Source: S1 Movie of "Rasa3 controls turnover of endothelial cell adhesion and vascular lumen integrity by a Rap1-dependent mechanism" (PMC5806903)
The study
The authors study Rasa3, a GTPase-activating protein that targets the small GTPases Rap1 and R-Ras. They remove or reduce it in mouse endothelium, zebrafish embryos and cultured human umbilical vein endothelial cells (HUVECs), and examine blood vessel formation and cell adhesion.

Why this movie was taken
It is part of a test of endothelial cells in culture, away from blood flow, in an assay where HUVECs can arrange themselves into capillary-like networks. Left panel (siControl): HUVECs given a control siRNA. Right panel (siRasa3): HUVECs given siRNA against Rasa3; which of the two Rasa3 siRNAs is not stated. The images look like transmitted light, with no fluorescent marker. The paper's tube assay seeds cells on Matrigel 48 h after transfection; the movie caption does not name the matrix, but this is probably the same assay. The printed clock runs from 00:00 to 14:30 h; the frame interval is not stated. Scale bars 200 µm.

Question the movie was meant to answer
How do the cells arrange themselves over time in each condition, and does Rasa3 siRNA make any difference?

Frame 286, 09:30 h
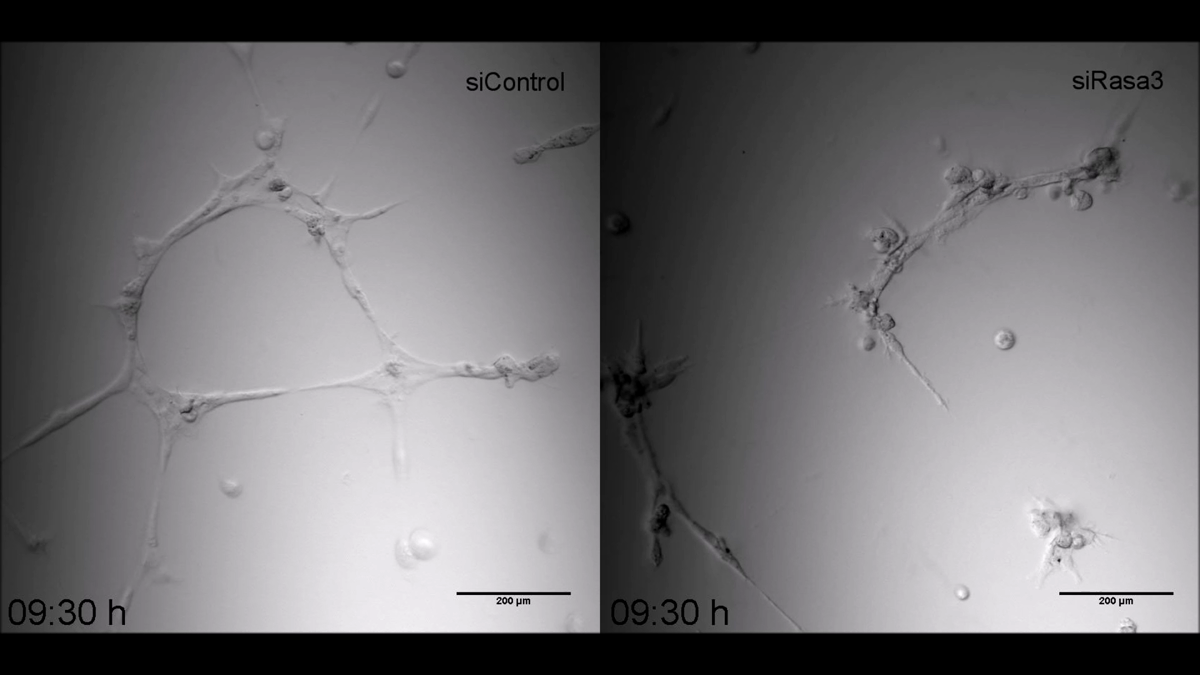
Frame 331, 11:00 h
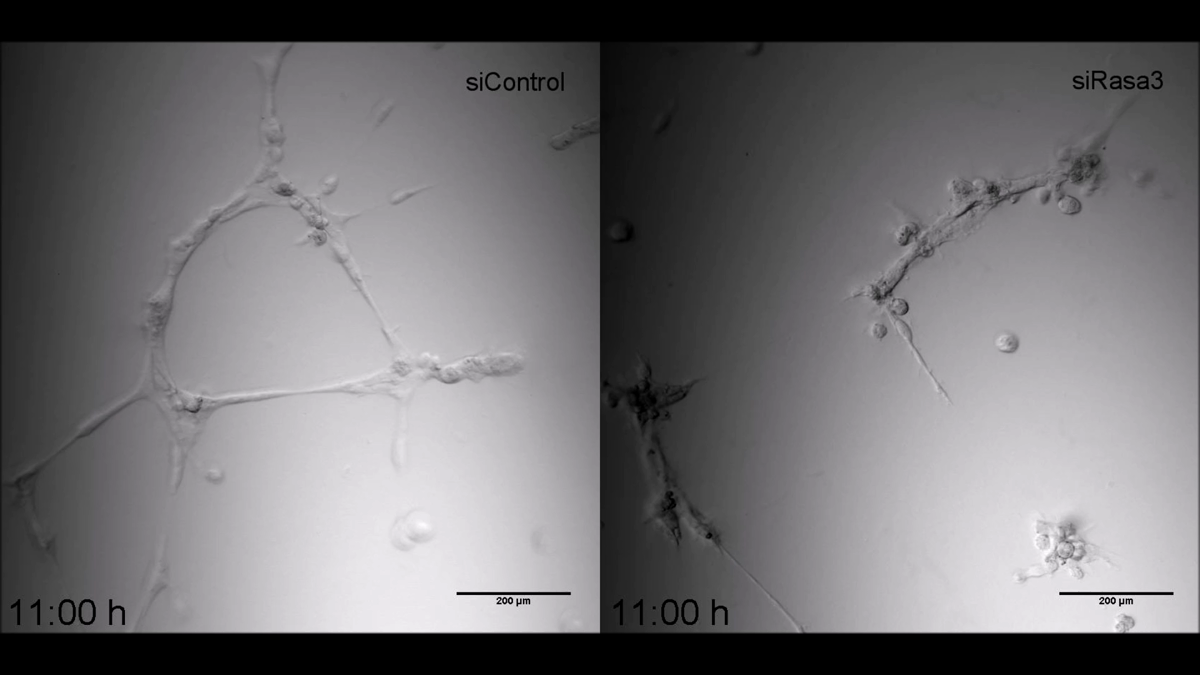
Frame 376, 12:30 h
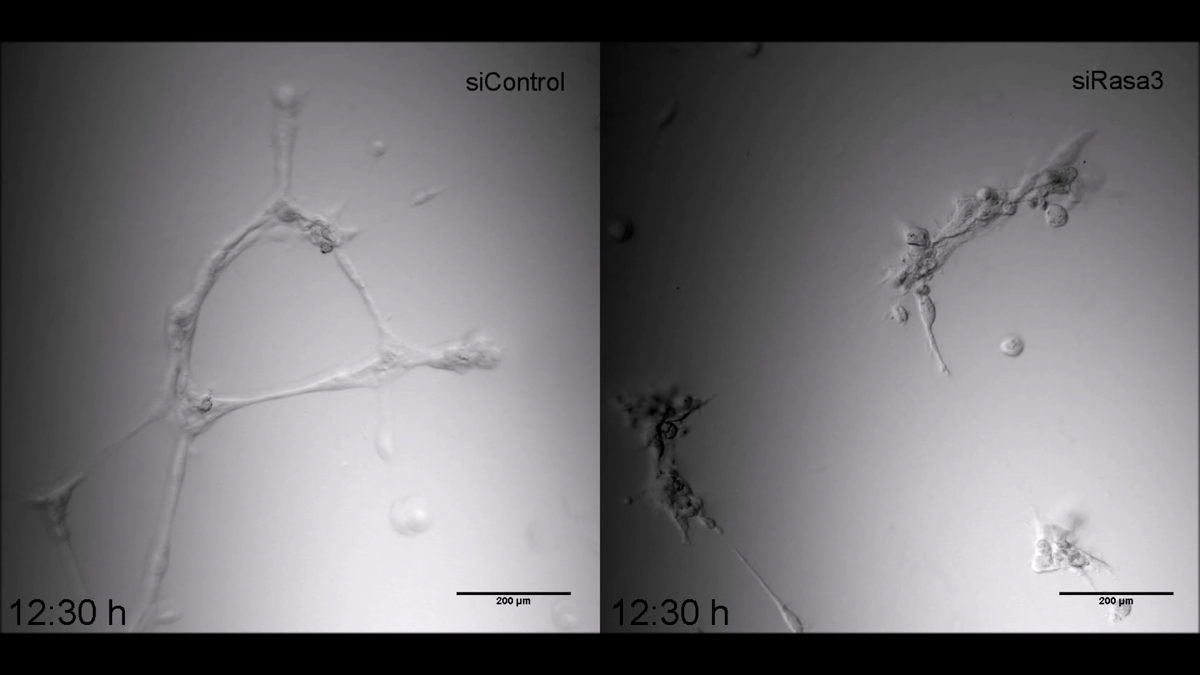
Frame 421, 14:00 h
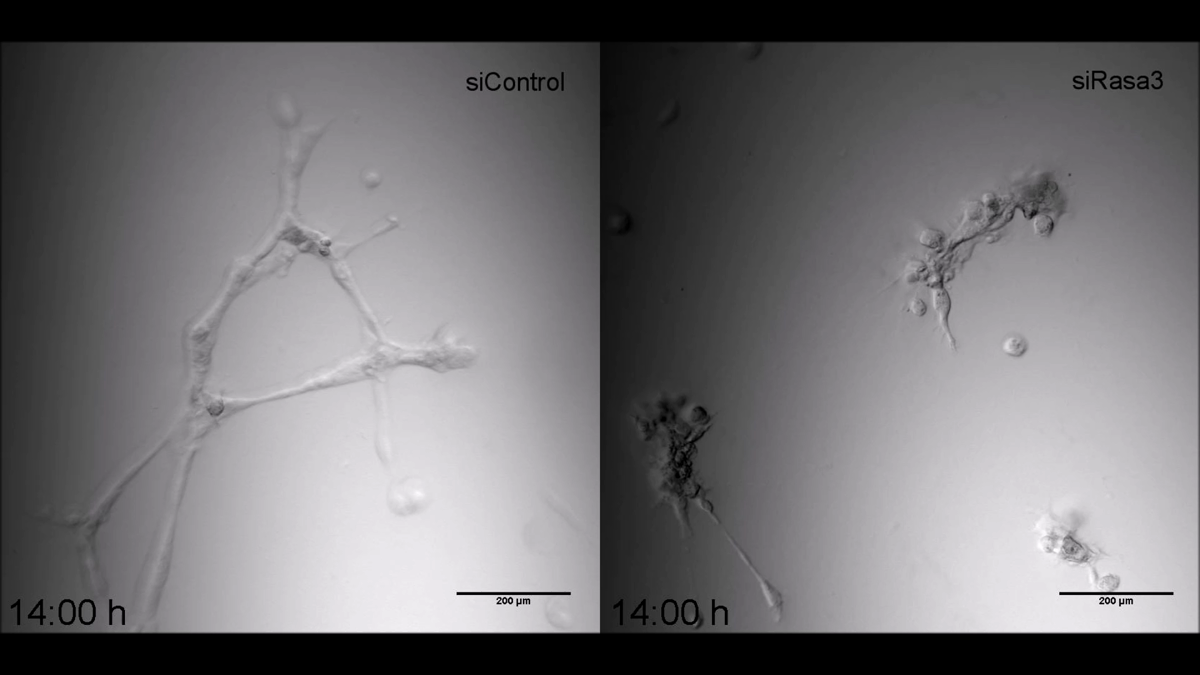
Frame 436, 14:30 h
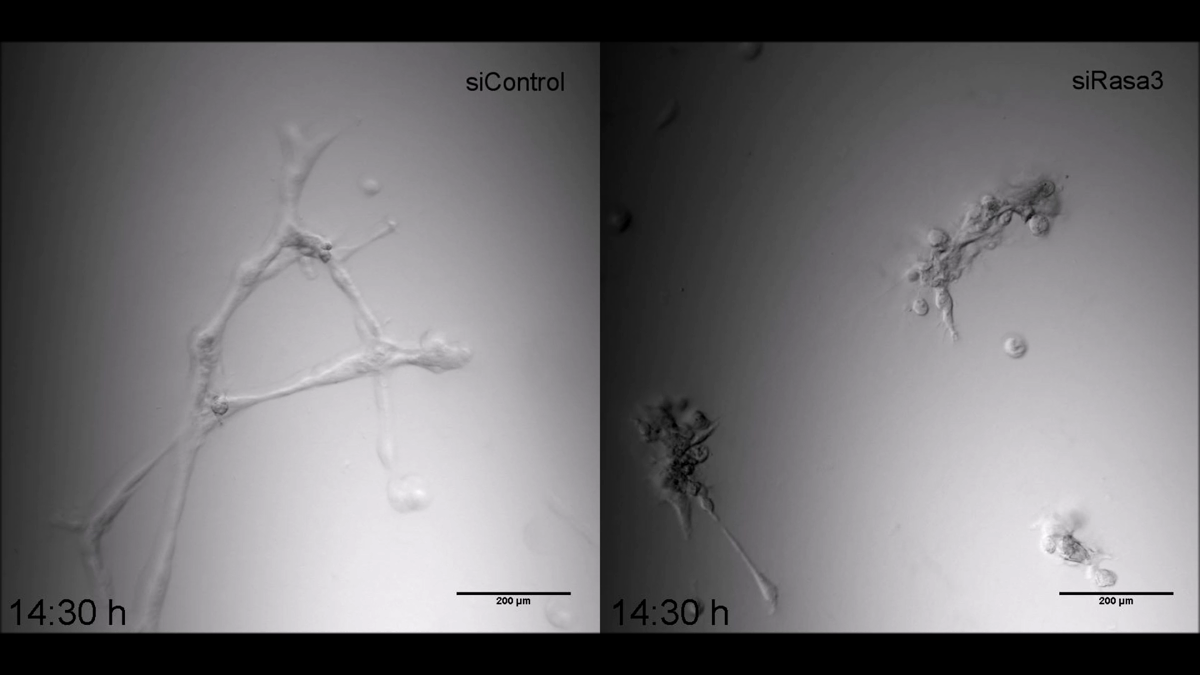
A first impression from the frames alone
A detached control cord bunches much as the siRasa3 arc does, giving a within-movie comparison for the clumping. Seen: the outward control cord loses its edge contact by about 09:00. It then shortens into a thick blunt mass, by my rough estimate from about 265 to 155 µm between 10:00 and 14:30 (about 40%). Over the same hours the siRasa3 arc shortens by about half. The control loop attached to that same cord also shrinks but stays open. Inference: any cord with a free end may collapse, so the siRasa3 clumps could follow from an unclosed network without needing higher contractility or altered adhesion in the late phase. The Rasa3-dependent step would then be earlier, between 03:00 and 08:00, when gaps were or were not bridged. This makes the summary's open-versus-closed idea testable from existing movies.

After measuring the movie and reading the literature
One loose control cord shortens like Rasa3-depleted cords
In one movie, one of two measured control cords with a loose end shrank about as fast, in proportion, as a Rasa3-depleted cord, but too few cords can be measured to say whether a loose end alone explains the clumping of Rasa3-depleted cells.

What is missing comes first. The claim needs many cords with free and fixed ends in both conditions, matched for length and cell number, or cords cut on purpose. This movie has one field per condition and 30 distinct images, and the only other movie shows single cells. The causal claim therefore cannot be settled.

The observation holds. HUVECs on a soft gel pull themselves into cords. From 10:00 to 14:30 the control lateral cord falls from 284 to 158 µm and the siRasa3 arc from 498 to 252 µm, or 41% and 49% by straight-line measures. Log rates are 0.114±0.023 and 0.159±0.017 per hour, the arc being faster by about 1.6 reading errors. The control cord's release at its outer end was not seen.

Counting all multicellular pieces with a free end or isolated that I could measure, 1 of 2 control and 3 of 3 siRasa3 pieces clearly shortened. The second control cord, at the top, goes only from 209 to 188 µm in 2.5 h, but its rate differs from the lateral cord by only about 1.3 reading errors, so it weakens the free-end rule without refuting it. The lower-right siRasa3 piece shortens fastest, 0.258 per hour, but earlier, with no control partner at that time. A thin control spur, probably one cell, grows.

Fixed ends slow shortening but do not stop it. All four sides of the closed control loop shorten, one of them uncertainly, and the loop loses 55% of its area while staying open. The two sides next to the free cord hold their length until about 11:00, while the cord already shortens. That fits tension resisted by the loop, an inference: no force was measured.

Rasa3 loss may still add to contraction. The paper measures more phospho-MLC and F-actin (Fig 5C), and S4B shows clumps at nodes still joined by cords. On the other side, adhesion to laminin was not raised (S5A). An early difference is seen: the control gap closes by 06:00-06:30 and the siRasa3 tail never joins its neighbour, one gap in each condition.

Retraction of narrow cords under tension on Matrigel (PMC6834294) and closing of small meshes (PMC12074657) are published. What remains is a caution: the legend describes collapse only for siRasa3, yet the control network in the same movie contracts too.

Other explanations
1. Rasa3 loss also raises late contraction or alters adhesion (about 45%, compatible with a generic base rate). For: higher phospho-MLC and F-actin in siRasa3 HUVECs (Fig 5C); stronger fibronectin adhesion (S5A) and more stable junctions (S9); 3 of 3 siRasa3 structures shorten, the fastest at 0.258 per h; S4B siRasa3#1 shows clumps at nodes still joined by thin cords, so clumping does not require an open arc. Against: arc and left fragment (0.159, 0.129) are close to the control cord (0.114) over 10-14.5 h; adhesion to laminin, a main Matrigel protein (established knowledge), is not raised in S5A; phospho-MLC was not measured in cords.
2. A free end alone sets late collapse and Rasa3 acts only in early bridging (about 20%). For: one similar pair; the control gap closes between 05:00 and 06:00-06:30, while the siRasa3 tail never joins the lower fragment. Against: top cord, 1 of 2 free control cords; anchored sides shorten; S4B clumps.
3. Local cell density and field choice decide which panel closes (about 25% as main cause here). Against: S4B shows reduced networks with two siRNAs. Not testable in one field.
4. Movement out of focus adds to apparent shortening. Tips blur late; mask area and path fall together, which does not exclude it.
5. Drift or display artefact (<3%): a check.

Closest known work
Nearest: PMC6834294 (opened, passages), Matrigel patterning with microvascular endothelial cells among others. Same: long narrow clusters 'eventually break and retract', holes merge, tension shown by puncture wounds. Differs: no Rasa3, no free v anchored cord comparison in passages read.
PMC12074657 (opened, passages): endothelial networks on Matrigel; lacunae number, branch number and covered area fall with time, smaller lacunae close. Same as the shrinking control loop. Differs: network statistics, no Rasa3, no single-cord rates in passages read.
PMC3974837 (opened, passages): CXCL4/VEGF-induced cord retraction and collapse on Matrigel linked to PKCδ and MLC-2. Differs: ligand-induced.
PMC5806903 (source, opened in passages): collapse described for siRasa3 only.
Left as new: only the side-by-side measurement, one control cord and one siRasa3 arc, in this movie.

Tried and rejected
Automatic scale-bar detection failed. 450 frames as samples: rejected, 30 distinct images. Drift as cause: rejected for the arc. Arc mask width not used, as the mask includes round cells and haze. My first reading, that the top control cord refutes the free-end rule, was weakened on retest: its rate differs from the lateral cord by about 1.3 reading errors. Early arc rate (5-8 h) uses hand-read lines and is only rough. S2 movie unsuitable. Free v anchored cord retraction: no exact match in searches.

